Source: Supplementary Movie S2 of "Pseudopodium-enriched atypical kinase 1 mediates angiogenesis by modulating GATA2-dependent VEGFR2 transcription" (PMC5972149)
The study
The authors ask what PEAK1 does in normal vertebrate biology, in particular in blood vessel formation, using zebrafish, mice and cultured human endothelial cells. In zebrafish they lower peak1 with splice-blocking morpholinos and image the intersegmental vessels (ISVs), which arise from the dorsal aorta or posterior cardinal vein.

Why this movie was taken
To follow individual endothelial cells during ISV formation in a living embryo. The embryo is Tg(fli1:nls-egfp), so the nuclei of all endothelial cells carry GFP (green). It was injected at the one-cell stage with SP1MO, a morpholino against peak1; a companion movie (S1) shows a control-morpholino embryo. Single panel, confocal time lapse starting at 24 h post-fertilization, one image every 5 min; the printed clock (h:min:s) runs from 0:00:00 to 4:50:00. Scale bar 50 µm. The notochord and vessels are not labelled in the frames.

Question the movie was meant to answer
In an embryo injected with the peak1 morpholino, how do the endothelial cells of the ISVs behave over time, in position and in number?

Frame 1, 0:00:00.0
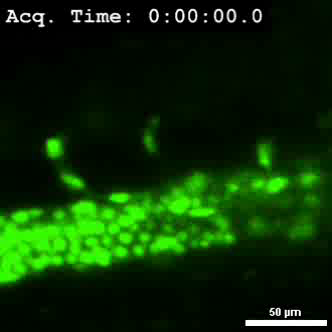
Intersegmental vessels are being built here by sprouting angiogenesis. In zebrafish generally, endothelial cells leave the dorsal aorta near somite boundaries in response to VEGF. A tip cell leads dorsally past the notochord while stalk cells follow, still joined to it, and sprouts lengthen through both migration and division. Tip cells later branch along the dorsal trunk and connect with their neighbours into the dorsal longitudinal vessel. Nuclear GFP from the fli1 promoter reports where each endothelial nucleus is and lets divisions be counted, but it hides filopodia, junctions and lumens. The experiment asks whether cells with lowered PEAK1, a scaffold linked in other cells to cytoskeletal and adhesion signalling, still migrate and multiply.

At the start, sprouting has already begun. Crowded nuclei fill the axial vessels, where the round ones may include fli1-positive blood precursors. Three sprouts rise from them, 60–70 µm apart, as segmental spacing predicts. One holds a leading nucleus roughly 35 µm above the axial vessels and an elongated follower, probably tip and stalk cells. The middle sprout has one clear nucleus and a faint one above it; the third has a single nucleus just leaving the vessel. The dorsal territory is still empty. One frame cannot show whether this is delayed.

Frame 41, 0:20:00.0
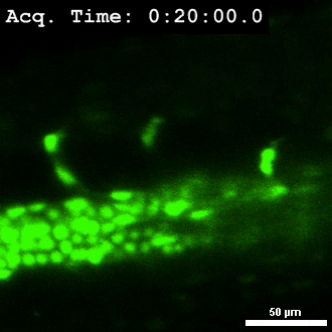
Over these 20 minutes the endothelial cells barely advance, and no nucleus clearly divides. In the two-cell sprout, the leader and follower shift dorsally by roughly 3–4 µm, but the axial vessel beneath them also shifts by 1–2 µm, so their true migration is only about 2 µm. They stay just over 20 µm apart, as expected if they remain joined within one sprout.

In the third sprout, the nucleus keeps its distance from the axial vessel, yet becomes brighter and slightly pinched at mid-length. It may be preparing to divide, or two nuclei may overlap; a focal shift, which also dims nearby axial nuclei, could explain the brightening.

Faint GFP now extends dorsally from the leading cells, probably reporter leaking into protrusions, so the cells still appear polarised dorsally. The middle sprout's "second nucleus" may therefore be part of one elongated cell. Slow progress fits impaired migration, but this interval is too short to attribute it to PEAK1 loss.

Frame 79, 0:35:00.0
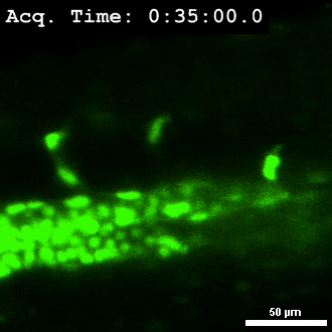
The sprouts remain nearly stalled: over these 15 minutes they still hold four clear nuclei, with no division and little dorsal progress. In the two-cell sprout the leader gains only 1–2 µm while the follower stays put or slips back about 1 µm, widening their gap from about 21 to 24 µm. That could mean the tip cell is stretching the sprout, but it is close to the size of tissue drift. The third sprout's nucleus moves ventrally by 3–4 µm together with the axial vessel below, so it is probably carried by the tissue rather than retracting.

This nucleus is now a smooth bean without two daughters, so its earlier pinch was not the start of a completed division. The middle sprout now looks more like one elongated nucleus. Faint dorsal GFP extensions persist, suggesting that cells stay polarised without making much headway.

In the axial vessels, round cells change arrangement while flat nuclei along the roof remain recognisable, fitting loosely held blood precursors inside an endothelial wall, though refocusing may contribute.

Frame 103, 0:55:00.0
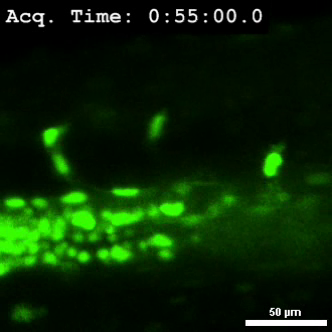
The follower cell is now the one moving in the two-cell sprout. Once the roughly 2 µm dorsal drift shared with the axial roof nuclei is subtracted, it climbs about 5 µm, mostly in the last 10 minutes, while the leader gains almost nothing. Their gap shrinks from about 23 to 18 µm, which weakens the earlier idea that the tip cell was stretching the sprout. The stalk cell can evidently still migrate, and may be catching up behind a slow tip.

The middle nucleus moves no further than the drift, and the third nucleus, slightly waisted again, also makes no net progress. Neither yields daughters, so the sprouts still hold four clear nuclei.

In the axial vessels, the packed round cells thin out and a darker space opens between dorsal and ventral rows. Blood precursors may be loosening or moving as the lumen opens, although refocusing could contribute. A lone GFP-positive cell ventral to the vessels, absent at 0:35, is probably a migrating myeloid cell rather than ISV endothelium.

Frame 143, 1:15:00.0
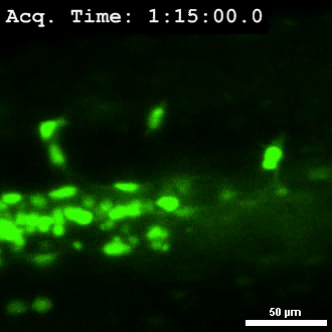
The sprouts are still advancing very slowly. All four sprout nuclei rise 4–6 µm, but the axial nuclei rise about 3 µm with them, leaving only 1–2 µm of net migration. The follower again gains slightly more than the leader, closing their gap from about 18 to 16 µm, so the stalk cell is still catching up behind a slow tip. No sprout nucleus divides. The third one's waist again yields no daughters, and a faint process beneath it suggests the cell remains anchored to the axial vessel.

Endothelial movement is not abolished: one roof nucleus below the two-cell sprout slides steadily along the wall by roughly 5 µm relative to its neighbours and tilts, perhaps rearranging within the wall or approaching the sprout's base.

Round cells keep disappearing from the ventral row as the dark space widens, consistent with blood precursors dispersing, though refocusing may contribute. Ventrally, two GFP-positive cells now sit where one was clear; a second may have migrated in or come into focus, or the first may have divided.

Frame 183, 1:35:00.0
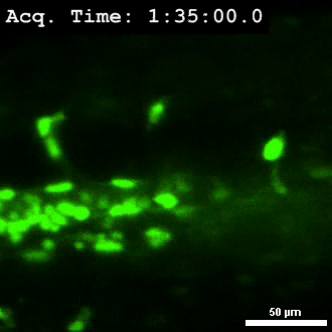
The third sprout is now making the clearest advance. Its nucleus climbs about 5 µm away from the foot of the process beneath it, which stays nearly still, so the trailing process stretches from about 20 to 25 µm. The cell is probably moving its body dorsally while its rear stays anchored to the axial vessel. Its waist smooths into an oval without producing daughters.

Elsewhere, after allowing for roughly 2.5 µm of shared drift, the follower and middle nuclei gain only 1–2 µm and the leader gains nothing. The follower closes to about 14 µm behind this stalled leader. Four sprout nuclei remain, so any extension so far comes from movement, not division.

The roof nucleus has stopped sliding. Small round cells reappear ventrally in the axial vessels, so they are probably shuffling or changing focus rather than steadily dispersing. Of the two ventral cells, one elongates and travels roughly 20 µm within 10 minutes, supporting a migrating myeloid identity and showing that fast cell motility persists in this embryo.

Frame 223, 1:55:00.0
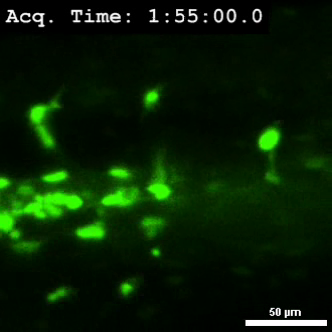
An endothelial cell in the axial vessel beneath the middle sprout appears to be sending a process dorsally. The haze above its nucleus resolves by 1:55 into a tapering extension about 25 µm long, pointing toward the middle sprout. It may be a new stalk cell joining that sprout, but its nucleus has not left the vessel, and a shift in focus could be revealing an existing process.

The established sprouts remain nearly stalled. Their nuclei rise 6–8 µm, but the axial roof nuclei rise about 6.5 µm with them. Only the middle nucleus gains 1–2 µm; the third cell stops lengthening, its process holding at about 25 µm. The follower no longer closes on the leader, whose thin dorsal protrusion reaches several micrometres further without its nucleus following. These cells may therefore extend protrusions better than they move their bodies. No sprout nucleus divides.

Beneath the vessels, the probable myeloid cells keep changing shape and moving tens of micrometres, so fast motility persists.

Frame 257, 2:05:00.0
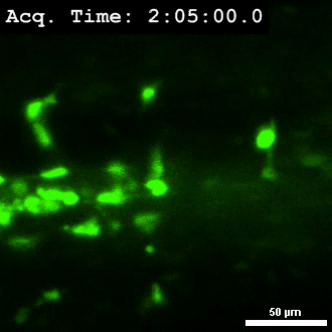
The sprout cells still probe dorsally without advancing. The axial roof nucleus below the two-cell sprout rises about 2.5 µm with the tissue, and the leader and middle nuclei rise no further. The follower lags slightly, reopening its gap to the leader from about 14 to 16 µm. The leader's thin dorsal protrusion persists, its tip still more than 20 µm from the centre of its nucleus, so the cell holds a dorsal extension without pulling its body after it.

The third cell loses some of its earlier gain: its nucleus stays level while its foot rises with the tissue, shortening the process between them from about 24 to 21 µm. Its rear remains attached, so this is probably slackening rather than detachment. No sprout nucleus divides.

Beneath the middle sprout, the dorsal process brightens but extends no further than drift, and its nucleus stays in the vessel. A nearby roof nucleus turns from flat and bright to dim and diffuse while its neighbour stays sharp. It may be entering mitosis, when nuclear GFP disperses, or leaving focus; no daughters are visible.

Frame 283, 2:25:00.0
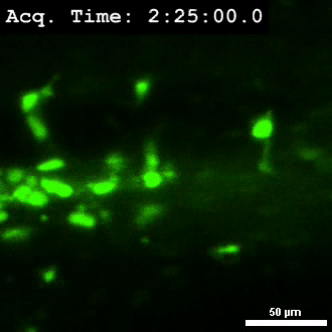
The sprouts stay almost stalled over these 20 minutes, and movement and cell number are both flat. The axial roof nuclei rise nearly 5 µm with the tissue; leader and follower rise about the same, still 16–17 µm apart, and the middle nucleus lags by about 1 µm. Only the third cell gains 1–2 µm, its trailing process lengthening from about 21 to 23 µm, so its anchored rear is being stretched slightly again. The leader keeps its thin dorsal protrusion throughout, so it goes on probing without moving its nucleus.

No sprout nucleus divides. The dim roof nucleus stays diffuse without daughters, making defocus likelier than mitosis. Below the middle sprout, the process-bearing cell has not left the vessel; a small signal appears beside it, perhaps a neighbour coming into focus. Blurred axial cells resolve into two round ones, more likely separating than dividing.

One probable myeloid cell apparently covers over 40 µm in 10 minutes, then slows and elongates, so fast motility persists outside the ISVs.

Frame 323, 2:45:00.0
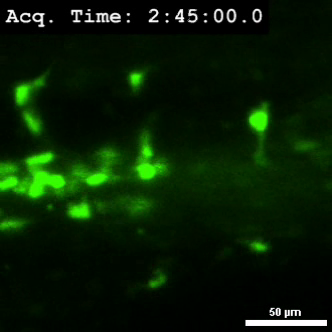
The follower is now falling behind in the two-cell sprout. Most axial nuclei rise about 4–5 µm with the tissue; the leader keeps up or gains about 1 µm, while the follower rises only about 3 µm, so their gap widens from about 17 to 19 µm. The approach made up to 1:35 is therefore being undone, probably because the stalk cell slackens or is held back by its link to the axial vessel. The middle and third nuclei gain about 1 µm at most, and the third cell's trailing process stays near 24 µm, so it remains anchored without stretching further. The four sprout nuclei yield no daughters. The leader keeps its dorsal protrusion, and the middle cell shows a faint one, so polarity persists while the cell bodies stall.

Beneath the middle sprout, the process may lengthen by 2–3 µm, and the swelling at its base becomes more distinct. This could be a second nucleus entering the sprout, or a thickened part of the process; the nucleus below still has not left the vessel.

Axial cells below the two-cell sprout regroup within 10 minutes into a tight cluster, probably blood precursors jostling against endothelium rather than dividing. If tracked correctly, one probable myeloid cell travels roughly 65–70 µm in 20 minutes while another reverses direction, so the stall does not extend to all fli1-positive cells.

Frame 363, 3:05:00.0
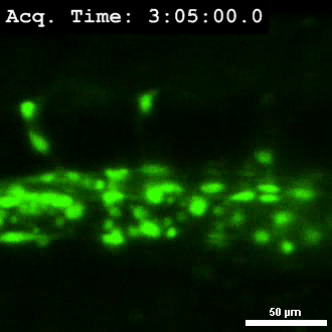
The sprouts show no sign of a sudden collapse or of endothelial multiplication: up to 2:55 their nuclei stay in place without dividing, while axial cells shuffle and one probable myeloid cell moves on. The follower keeps dropping behind its leader, their gap reaching nearly 21 µm by 2:55, so it has lost much of the ground it gained earlier. From 3:00 the embryo has shifted in position and imaging depth, so positions and counts across this step are not comparable.

If tracked correctly, leader and follower keep their order, still about 21 µm apart at 3:05, with the leader roughly 40 µm above the vessel roof. That fits a stalled leader, and the wide spacing is not a product of the new plane, because it was there before. The dim nucleus in the third sprout's region could be the same cell or another; the loss of its process, the one beneath the middle sprout, and the myeloid cells is not evidence of retraction or death.

Axial endothelium now appears as rows of flattened nuclei, with round, probably blood-lineage cells between them. Because so many cells had lain outside the earlier plane, my suggestion that precursors were dispersing is weakened.

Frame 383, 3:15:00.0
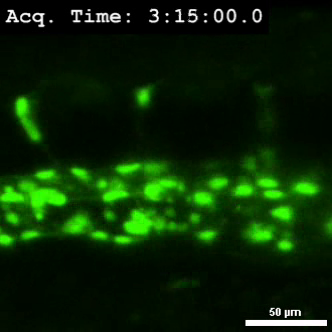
The follower is again the cell that moves: in the two-cell sprout it climbs about 5 µm beyond the roughly 3 µm rise shared with the axial nuclei, and narrows as it comes up against the leader. The leader gains nothing, so their spacing falls from about 21 to 15 µm. The stalk cell probably still crawls or is pulled along the sprout and crowds behind a stalled tip, though tilting of the tissue could shorten the apparent gap. The two adjoining nuclei were both present before, so this is not a division.

The middle nucleus only keeps pace with the tissue. In the third sprout's region, the nucleus fades while a faint column of GFP appears, ending nearly 60 µm above the axial roof. It may be a long, thin protrusion or an out-of-plane sprout, so nuclear stalling need not mean the whole sprout is short.

Flattened endothelial nuclei now also line the ventral vessel wall around clusters of round cells, but the changed focus prevents reading this as proliferation.

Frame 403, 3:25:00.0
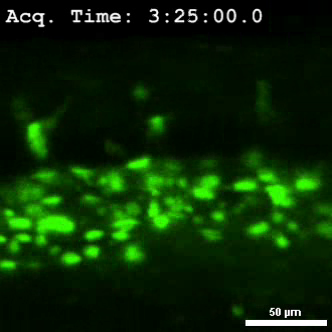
The embryo drops by about 17–19 µm while this 3:25 image is being collected, so the interval probably shows the same ISV cells twice rather than any new ones, and it cannot reveal how far they migrated. The middle sprout's nucleus appears dimly at its old height and again, brighter, about 19 µm lower. Axial nuclei likewise appear in two overlaid sets, the lowered one reaching more ventrally, so this is neither endothelial proliferation nor the arrival of a follower.

In the two-cell sprout, leader and follower have joined by 3:20 into one continuous bar of nuclei. At 3:25 that bar reappears about 17 µm lower, with a faint remnant at its old height and a slanting dorsal protrusion. The stalk cell therefore stays crowded against its leader, which still probes dorsally.

In the third sprout's region, the faint column keeps its old height, nearly 60 µm above the roof, so it probably lies at a depth imaged before the drop. It still supports a real out-of-plane sprout or long process. No division is visible.

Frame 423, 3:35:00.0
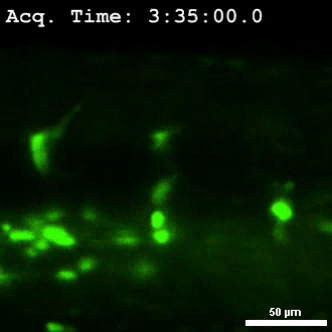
The embryo's drop continues more slowly and the plane has changed, so the loss of most axial cells is not cell death or emptying. Recognisable nuclei in the two-cell sprout and the axial vessels all drop 7–9 µm together, leaving no clear net migration.

The new plane shows the middle sprout's region as a file of four bodies: a nucleus on top, a dimmer elongated one about 35 µm below it, and a bright touching pair at the base, roughly 55–60 µm below the top. Both members of the pair were already there at 3:25. Their order and spacing resemble the process, the swelling at its base and the vessel nucleus seen there up to 2:55, so the swelling was probably a second nucleus and the process may hold another. This sprout therefore probably has more cells gathered at its base than I counted before, unless the file overlays the opposite ISV. The pair could be sisters from an earlier division, but no division occurs here.

In the third region, a bright nucleus formerly lost among axial cells now stands alone with faint processes above and below, like a polarised cell at a sprout base. The bright bar in the two-cell sprout stays put apart from the shared drop, while its slanting protrusion appears perhaps 7 µm longer, though better focus could explain this.

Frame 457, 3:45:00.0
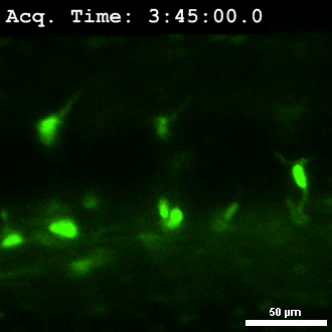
The endothelial cell in the third sprout now has the form of a migrating tip cell. Its nucleus changes from round to a narrow spindle, forked processes extend dorsally, and a looping tail runs back toward the axial vessel. The nucleus rises about 21 µm; since neighbouring nuclei rise roughly 5–8 µm, and its apparent foot about 10 µm, it may have gained some 10 µm in 10 minutes. That would be the fastest advance of any ISV cell so far, showing that motility is not abolished. However, the plane has shifted again, and the original third cell also had a tail of about 24 µm, so it may simply have returned to view.

In the middle sprout, the top nucleus rises only with the tissue. The basal pair, previously stacked, now lies side by side, so these cells probably rearranged or are being viewed at a new tilt; they remain two. The nucleus above them fades, as do many axial cells, which fits defocus rather than loss. The two-cell sprout keeps its slanting protrusion, and its nucleus looks shorter. No division is visible.

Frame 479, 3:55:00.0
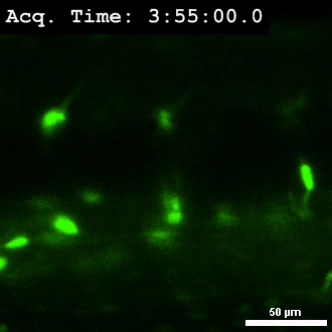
The tip-like cell in the third sprout lunges dorsally and then falls back, so it ends this interval with no net advance. By 3:50 its nucleus has risen about 8 µm and tilted, stretching the trailing process from about 25 to 30 µm, while the axial roof nuclei rise only 2–3 µm. By 3:55 it has dropped back, and that process is again about 23 µm long. Its forked dorsal processes largely disappear as well. The cell may pull forward without securing a dorsal foothold, then recoil on its still-attached rear, though refocusing could mimic some of this. The rapid advance suggested at 3:45 therefore did not last.

The top nuclei of the other two sprouts rise 5–6 µm, only 2–3 µm more than the axial nuclei. Because they rise together, tissue tilt could account for this as well as migration. Both keep fainter dorsal protrusions. The middle sprout's basal pair overlaps and then looks stacked again, still two nuclei, so no division is visible. A slender cell entering far ventrally may be myeloid.

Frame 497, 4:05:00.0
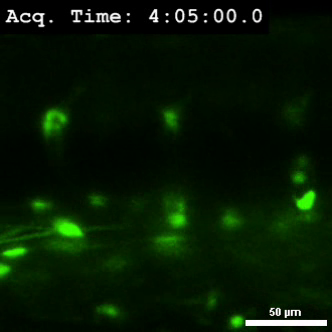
The endothelial cell in the third sprout has lost its tip-cell form and fallen back further. Its nucleus drops about 14 µm while most nuclei elsewhere drop only 2–3 µm, leaving roughly 11 µm of net descent. It changes from a spindle to a compact, notched body close above its old foot, where the tail had been about 23 µm long. This strengthens the recoil idea: the cell probably lost its dorsal hold while its rear stayed attached. Two small dim bodies now lie above it; they could be pieces of a retracting process, fragments of a damaged cell, or other nuclei entering focus, but their unequal size and brightness do not suggest division.

In the two-cell sprout, the top nucleus becomes a dimmer ring about 15 µm across, perhaps two curved nuclei overlapping or an early sign of cell stress, and its protrusion fades. The other sprout cells gain no clear height. An axial cell below shows long processes along the vessel, suggesting axial stretching or better focus. New ventral cells may be myeloid.

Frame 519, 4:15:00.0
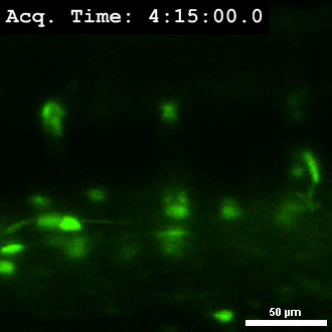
The cell in the third sprout recovers rapidly. Its compact nucleus rises about 20 µm in 10 minutes, more than half of that after 4:10, and becomes a narrow spindle nearly 20 µm long. Neighbouring nuclei rise only 3–6 µm, so it gains roughly 15 µm, trailing a thin process about 14 µm long that ends in a branched foot. The cell probably stayed attached at its rear and pulled forward again, so its motility is intact but poorly sustained. A brightly labelled myeloid cell crawling along the sprout could also move this fast and reverse.

The nucleus passes beside the lower dim body, which rises only with the tissue. That body is therefore more likely a separate nucleus than a fragment, and my suggestion of cell damage is weakened.

The two-cell sprout's ring becomes elongated, favouring overlapping nuclei or refocusing over stress; neither it nor the middle sprout's top nucleus gains height. Below, a dimmer nucleus appears beside the process-bearing axial cell, but their unequal brightness, and no visible mitotic stage, suggest a neighbour rather than a daughter.

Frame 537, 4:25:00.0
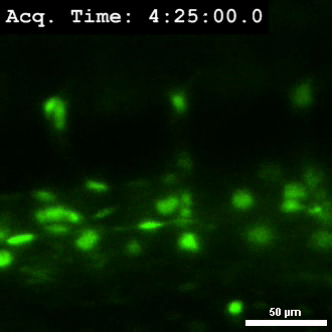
The leading endothelial cells still make no net headway. The top nuclei of the two-cell and middle sprouts rise about 2 and 6 µm, no more than the roughly 3–7 µm rise of recognisable axial nuclei. The plane has shifted again, so the many extra axial nuclei do not show proliferation, and no division is visible.

In the third region, a diffuse nucleus brightens about 55 µm above the axial roof, where only a haze lay before; it too rises with the tissue. This supports a real out-of-plane sprout, as its column suggested, with its leader nearly level with the other two. The fast spindle below has vanished, perhaps out of focus or by crawling away, so it probably was not the tip cell I suggested at 3:45; a myeloid identity gains weight.

Along the axial vessel, a spindle-shaped cell with thin processes at both ends appears where the earlier long process pointed. That process may have been its own, or the process-bearing cell may have migrated there. Three small bodies at the middle sprout's base could be fragments or partly focused nuclei.

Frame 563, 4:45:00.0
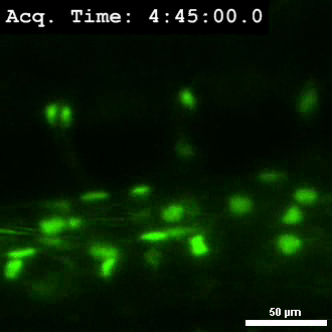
The two-cell sprout now shows two nuclei side by side. The hooked shape separates by 4:30, and at 4:45 two nuclei of similar size and brightness sit about 9 µm apart. A recent division could leave such a pair, but no mitotic stage is visible, and a leader and follower had already come together by 3:15. Overlap is therefore likelier, as the ring at 4:05 suggested.

All three leading nuclei sink with the tissue until 4:35, then rise 5–8 µm by 4:45 while the roof nucleus rises about 3 µm. The middle sprout's lower nucleus rises about 10 µm and brightens, perhaps a follower climbing. Because they shift together as new axial nuclei appear, tilt or refocusing could explain much of this modest gain.

In the axial vessels, thin parallel streaks are clear again at 4:40–4:45, resembling those beside the process-bearing axial cell at 4:05. They may be long cell processes or fast-moving blood cells smeared during scanning. The small bodies at the middle sprout's base are no longer visible, so they remain unidentified. A round ventral cell, probably myeloid, leaves ventrally.

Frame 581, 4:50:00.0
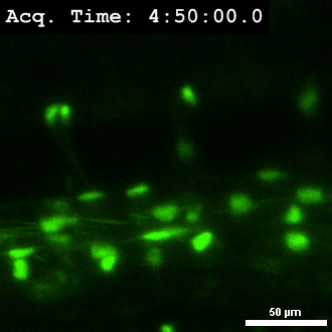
The sprouts end the movie still stalled. In this last 5 minutes the middle leader gains about 2 µm while the axial roof nuclei rise 0–1 µm, and the other leaders gain essentially nothing. The paired nuclei close from about 9 to 7.5 µm as one tilts toward the other. They are not separating as daughters typically would, so overlap of leader and follower remains likelier than a recent division.

Across the movie, the leading nucleus of the two-cell sprout goes from roughly 35 to 50 µm above the vessel roof, about 0.05 µm/min, with no division seen and no nuclei in the dorsal territory where neighbouring sprouts would connect. Control tip cells in another study averaged 0.19 µm/min, and control ISVs held three or four cells (PMC4325377). In the control-morpholino movie, one sprout starts about as low, reaches about 95 µm with a T-shaped tip, and goes from two nuclei to four; another stays near 50 µm but is also well populated. This fits PEAK1 loss limiting both migration and cell addition, but one embryo of each kind cannot prove it, and plane shifts prevent a reliable count here.

Axial cells still rotate and shuffle, and a probable myeloid cell appears ventrally, so motility is not lost everywhere.

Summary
Intersegmental vessels grow when endothelial cells leave the axial vessels, migrate dorsally behind a tip cell, and divide. Nuclear GFP reports their positions and number. At 0:00 three sprouts held four clear nuclei, the two-cell sprout's leader roughly 35 µm above the vessel roof. Until 2:55 these cells crept dorsally, largely carried by tissue drift. The follower approached its leader to about 14 µm by 1:35, then fell behind until nearly 21 µm separated them at 2:55; the third cell stretched a process attached at its rear. Leaders kept thin dorsal protrusions, but their nuclei scarcely followed. From 3:00, changes of plane made tracking uncertain, and at 3:25 a drop of the embryo showed the same nuclei twice. By 3:20 the follower had closed on its leader again. Around 3:40–4:15 a spindle-shaped cell in the third sprout's region advanced, fell back and advanced again, then vanished. By 4:50 the leading nuclei stood about 45–60 µm above the roof and the two-cell sprout's nuclei lay side by side. Net progress was therefore slow rather than absent. I saw no convincing division, while axial and probable myeloid cells kept moving.

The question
The movie answers this partly. ISV endothelial cells in this embryo move slowly: the two-cell sprout's leader gains only about 15 µm relative to the roof in nearly five hours (0:00, 1:35, 3:05, 4:50), about 0.05 µm/min, and no nuclei reach the dorsal region where neighbouring sprouts would connect. Control tip cells in another study averaged 0.19 µm/min, with three or four cells per ISV (PMC4325377). Numbers stay low in the two-cell sprout, which still shows two nuclei; the middle sprout shows one at first and two at the end, with others gathered at its base from 2:45 or 3:35. Position is clearer than number, because plane shifts from 3:00 hide or reveal nuclei. In the control-morpholino movie, one sprout reaches about 95 µm above the roof, forms a T-shaped tip and goes from two nuclei to four, while another stays near 50 µm with several nuclei. The contrast fits reduced migration and proliferation after PEAK1 lowering, but attributing it requires more embryos and rescue.

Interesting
1. Leaders hold dorsal protrusions without moving their nuclei far, while the follower closes in, drops back and closes in again (1:35, 2:55, 3:20). PEAK1 might help turn protrusion into traction through adhesions. I am moderately sure of the pattern, unsure of the mechanism. Membrane and F-actin reporters with mosaic morphant cells could test it.

2. The spindle-shaped cell's advance and fall over an attached tail (3:45–4:15) could mean unstable dorsal adhesion, or a myeloid cell crawling past. Confidence in the movement is moderate and in its identity low. An endothelial reporter combined with a myeloid one, full z-stacks, and laser cutting of the tail would separate these.

3. Probable myeloid cells travel tens of micrometres while sprouts creep, especially from 1:35 to 2:45. PEAK1 may matter less for amoeboid crawling than for endothelial cells pulling on matrix and neighbours. I am fairly sure of the fast motility, less sure of cell identity. Measuring mpeg1- or mpx-labelled cell speeds in control and morphant embryos, then confirming in peak1 mutants, would test it.

